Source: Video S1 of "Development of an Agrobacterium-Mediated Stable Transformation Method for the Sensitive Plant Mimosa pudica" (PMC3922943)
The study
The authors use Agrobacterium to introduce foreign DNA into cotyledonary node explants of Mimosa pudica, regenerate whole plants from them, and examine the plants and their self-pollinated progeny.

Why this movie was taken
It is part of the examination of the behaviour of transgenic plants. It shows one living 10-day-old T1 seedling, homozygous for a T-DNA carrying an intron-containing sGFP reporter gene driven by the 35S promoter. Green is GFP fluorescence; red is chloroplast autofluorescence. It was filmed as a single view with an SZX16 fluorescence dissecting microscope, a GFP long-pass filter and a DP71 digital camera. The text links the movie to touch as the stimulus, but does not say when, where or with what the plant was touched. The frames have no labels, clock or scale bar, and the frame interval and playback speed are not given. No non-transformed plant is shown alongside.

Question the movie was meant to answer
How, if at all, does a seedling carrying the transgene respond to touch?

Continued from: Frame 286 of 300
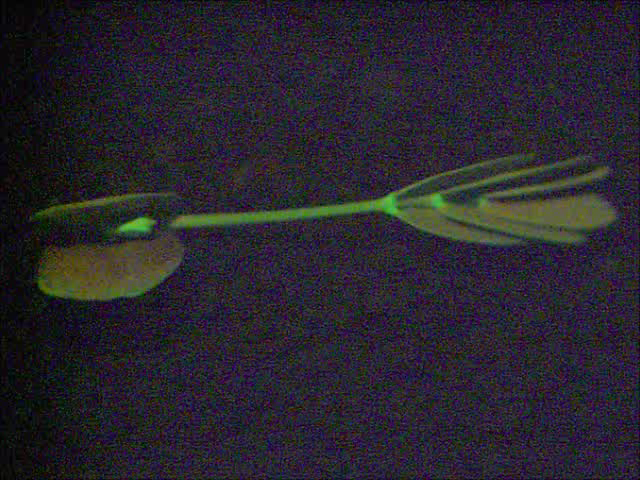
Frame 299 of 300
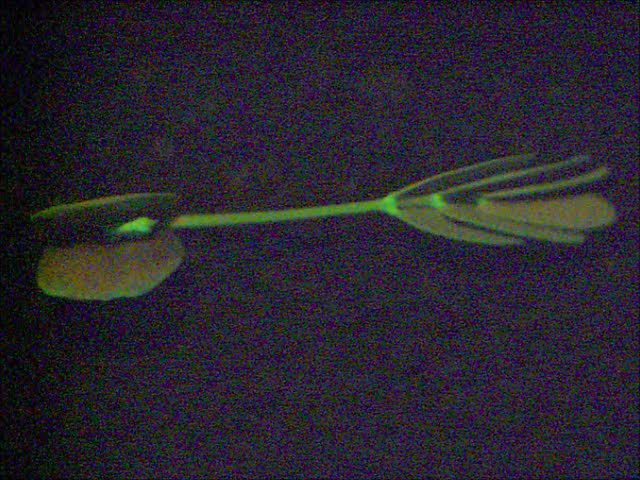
The leaf's motor organs now hold a steady folded posture. The petiole, its far end and all three leaflet pairs keep their positions, and the late closure of the basal pair has faded to the limit of what can be measured, with only the untouched basal leaflet perhaps still creeping inward. Net ion and water loss from the motor cells has probably all but stopped, while reuptake has not yet restored enough turgor to reopen a leaflet or lift the petiole.

The balance appears to have been reached before full closure. Partner tips remain apart, and the touched terminal leaflet still shows a broad face beside its nearly edge-on partner. The light touches may have caused only partial turgor loss, although a rolled rachis would exaggerate the difference between the two sides.

The filming ends before any recovery, so the movie supports touch-driven movement in this GFP-expressing seedling but cannot show whether its pulvini reset normally.

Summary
Mimosa leaflets and petioles move at pulvini. From other work, touch triggers calcium and electrical signals [PMC9663552], and motor cells on one side lose ions and water while the turgid opposite side bends the joint [PMC7284940]. GFP here marks transgene expression, so the response is read from movement.

The first leaf stayed open through frame 40, with a probe already nearby. Touching one terminal leaflet (about 46–68) was followed by folding of that pair (by 79, continuing past 96). Touching a middle leaflet (from about 84–86) was followed by middle-pair folding (114–139), and touching a basal leaflet (from about 134) by basal-pair folding (from 154–158 onward). Each pair kept moving after release. The probe met the petiole around 181–183 and was clear of it by 199. The petiole lengthened in view by roughly 30% of its starting length, far too fast for growth, so the primary pulvinus probably lowered it. It recoiled only slightly as the load eased, then moved onward; about a third of the whole displacement came after the probe let go. It levelled off between about 222 and 247. Basal leaflets crept closed until near the end, and nothing had reopened by frame 299.

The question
The seedling responds to touch by folding its leaflets, and probably by lowering its petiole. The movie answers clearly for the leaflets. All were still before contact (1–40), each pair closed after its own touch, and closure progressed with the probe off the plant (71–83, 116–132, 156–177), which elastic recoil cannot explain. The petiole evidence is good but less direct: it kept moving away from its start after release (197–247), opposite to elastic or viscoelastic recovery, while the cotyledons hardly moved. The drop is still inferred from apparent lengthening, and sagging of a strained base remains possible. With one plant, no non-transformed control and no time scale, the movie cannot show that sensitivity or speed is normal. Recovery was not filmed.

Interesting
1. Excitation seems confined to the touched pair: the untouched partner folds, but the next pair waits for its own touch. In other work, touching a pinna tip folds leaflets one after another along its axis [PMC9663552], so here the touch may have been too light, the seedling leaf may conduct poorly, or the next touch may have come before the signal arrived. Moderately sure, since the time scale is unknown and pushing may strain both pulvini. Test: touch one restrained blade, wait, and record voltage or a calcium reporter in neighbouring pulvini.

2. The petiole showed no lasting drop through three leaflet touches, but moved after its own. The primary pulvinus may have a higher threshold or receive little signal from the leaflets; in other work, touch-induced action potentials do not pass the secondary pulvinus to other pinnae [PMC9663552]. Fairly sure of the sequence, unsure of the cause. Test: film from the side with calibrated forces, varying touch order.

3. GFP looks brightest at the pulvini and shoot apex. This could reflect dense cytoplasm, lower chlorophyll or thicker tissue rather than stronger 35S activity. Sure of the pattern, unsure of the cause. Test: confocal sections of transgenic and non-transformed plants, with GFP transcript measured by tissue.

